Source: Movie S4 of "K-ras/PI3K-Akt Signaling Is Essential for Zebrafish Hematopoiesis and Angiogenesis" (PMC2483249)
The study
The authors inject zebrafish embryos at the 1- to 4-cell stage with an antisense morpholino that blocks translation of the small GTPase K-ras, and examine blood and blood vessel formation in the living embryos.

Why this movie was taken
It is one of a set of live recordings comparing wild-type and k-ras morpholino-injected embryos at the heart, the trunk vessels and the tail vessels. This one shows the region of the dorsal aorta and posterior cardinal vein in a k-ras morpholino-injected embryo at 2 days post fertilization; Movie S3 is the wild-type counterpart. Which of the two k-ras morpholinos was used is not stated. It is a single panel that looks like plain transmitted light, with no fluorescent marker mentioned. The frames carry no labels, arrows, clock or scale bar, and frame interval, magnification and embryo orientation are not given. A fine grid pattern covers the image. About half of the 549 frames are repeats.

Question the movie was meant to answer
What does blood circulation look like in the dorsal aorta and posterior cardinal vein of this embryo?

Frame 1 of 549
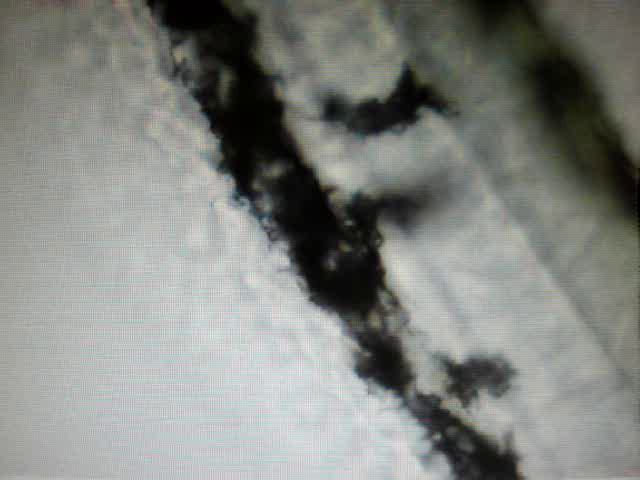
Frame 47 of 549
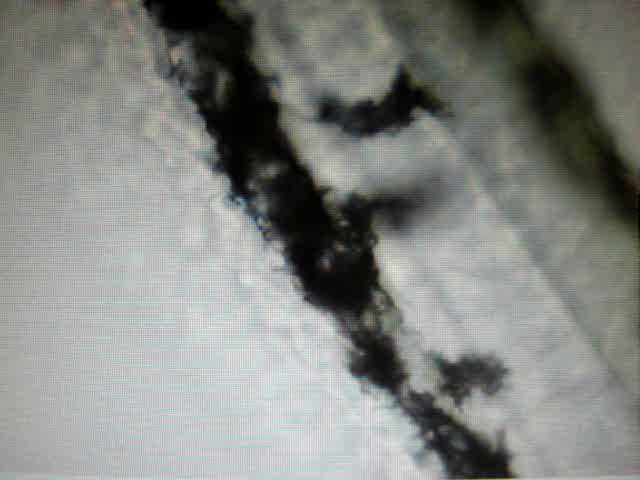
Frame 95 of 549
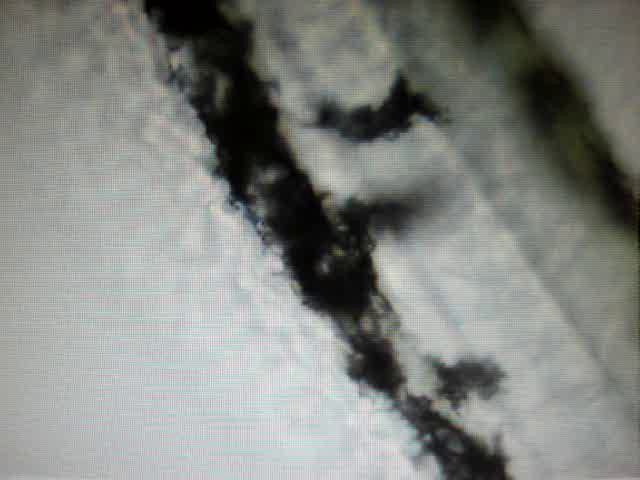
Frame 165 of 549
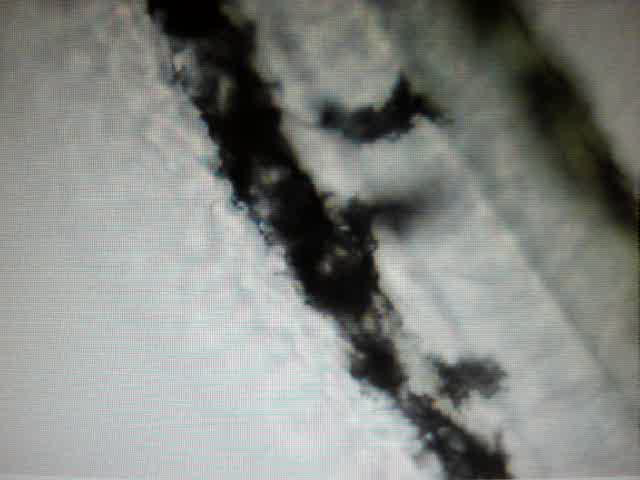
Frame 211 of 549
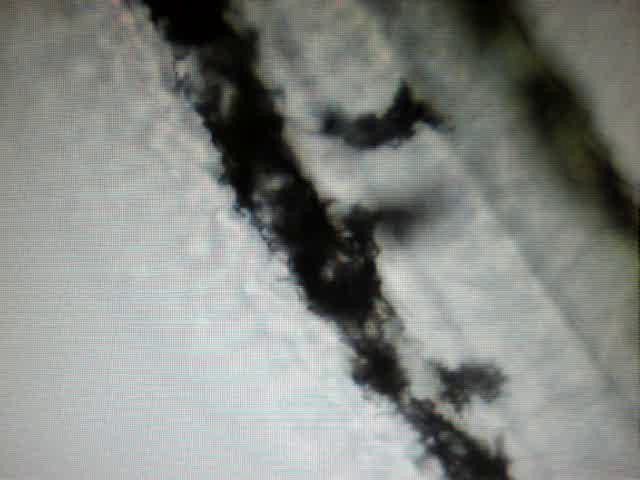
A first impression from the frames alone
Open, perfused trunk vessels carry very few blood cells. Seen in frames (frame-by-frame notes): single dark cells change place along the aorta relative to fixed melanophores and notochord, about three at a time and sometimes none, while cells also pass through flank vessels and at the ventral margin. Established: at 2 dpf both axial vessels are normally filled with primitive red cells, and the wild-type companion shows continuous streams. Inference: flow and lumens are present, so a shortage of circulating red cells fits better than a failed pump or closed tubes. The movie cannot tell whether the cells were never made, died, or are held elsewhere.

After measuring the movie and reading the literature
Few blood cells in a K-ras knockdown fish
In this one two-day-old zebrafish embryo lacking K-ras, the main trunk artery is open but carries only about two separate blood cells per view instead of the normal dense red stream, which is what the authors already reported.

At two days a normal zebrafish embryo has its main trunk artery and vein filled with red cells, as Movie S3 shows. The question was whether the K-ras knockdown embryo of Movie S4 has open vessels with few cells.

Two limits come first. The movie contains no test of cause, and cells in the vein could not be confirmed: at the ventral margin dark flickers barely outnumber bright ones (9 to 5 and 3 to 1), and pigment hides most of the vein.

The artery is clear. After removing repeats, registering and subtracting static tissue, one line between notochord and ventral pigment carries separate dark spots, while notochord treated identically shows noise. In 81 distinct views I counted 146 sightings, about 1.8 per view, with no cell in 13; stricter or looser thresholds give 26 or 4 empty views. About 12% of the artery is occupied at any time. Two flank vessels also carry cells, with 26 dark to 4 bright and 7 to 0 events; pigment edges, the likely source of false movement, flicker bright more often than dark. Speed cannot be measured.

The same method in wild type finds a packed artery, streaming vein and busy intersegmental vessel, with red colour absent from the morphant artery. Other morphant movies agree: no frame of 104 shows a red heart, against 99 of 106 in wild type, and the tail artery shows 55 dark to 4 bright events.

So in this embryo circulating red cells are scarce while vessels are open. Slow flow alone would not empty an artery, although morphant hearts do beat slower. Whether cells were never made, died or are held elsewhere is untested here. The paper reports disrupted gata1 in 42 of 72 and globin in 13 of 30 embryos, so not in all, and also cells accumulated away from the circulation. Rescue is partial.

None of this is new. The movie's own caption states it, the text reports it in about 76% of more than 500 embryos, and Figure 2 shows it. Similar two-day phenotypes occur in klf1-klf17 and PDGF mutants. What remains is a count in one embryo and a caution about the vein. The finding is right in its main part and ordinary, so it scores low.

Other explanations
1. Cells made but held outside the circulation. For: the paper shows red cells accumulated off-circulation and ectopic globin cells, and itself argues for both loss and misdistribution. Against: staining and in situ also show loss. Test: whole-embryo red-cell reporter count; not available. 0.3 as main cause.
2. Slow heart or poor vessels. For: lower heart rate, disorganised intersegmental vessels. Against: slow flow alone leaves packed vessels, but the aorta is clear between cells. Speed could not be measured, so flow rate is untested. 0.07.
3. Imaging artefact hiding cells. For: refilmed screen, colour cast, detection depends on threshold (empty views 4 to 26 of 81). Against: spots far exceed notochord noise, and S3 filmed the same way is full. 0.03.
4. Non-specific morpholino toxicity as the reason for the phenotype. Against, in the paper: mismatch control, second morpholino, mRNA rescue. For: the mismatch still gave about 9% defects and no mutant was used. Not testable from the movie, and it concerns gene specificity rather than the cell shortage.

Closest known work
Nearest: PMC2483249, the source paper (opened): same finding in the same movie; what is left as new is only a count in one embryo and a caution about the vein. PMC10415360 (opened): klf1-klf17 double mutants have fewer circulating erythroid cells at 2 dpf, counted in intersegmental vessels; same phenotype, different genes. PMC10690055 (opened): PDGF ligand mutants have far fewer circulating red cells with no obvious heart abnormality and reduced gata1/hbbe3, assigned to ERK; same phenotype, different pathway. PMC3658992 (opened): activated N-Ras leaves primitive blood markers normal and stops circulation through vessel defects; opposite manipulation. PMC509301 (moonshine; abstract only): red cell aplasia with reduced gata1 and progenitor death.

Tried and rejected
Registration failed on a library argument and another run ended before the second movie; redone. Speed and direction: rejected, each view persists about three non-duplicate frames and cells jump unknown distances. Heartbeat rhythm in cell counts: no clear period. A first line placed beside the second flank vessel found nothing; a whole-field skewness map corrected it. Ventral-margin cells: not separable from jitter. Counts per frame double-counted views; replaced by counts per view. Decline between halves, 2.0 to 1.6 per view: not interpreted, focus and drift change. S6 vein-side line: 14 dark/5 bright, weak and beside moving pigment edges, not claimed. Wild-type cell count: not possible in packed vessels.

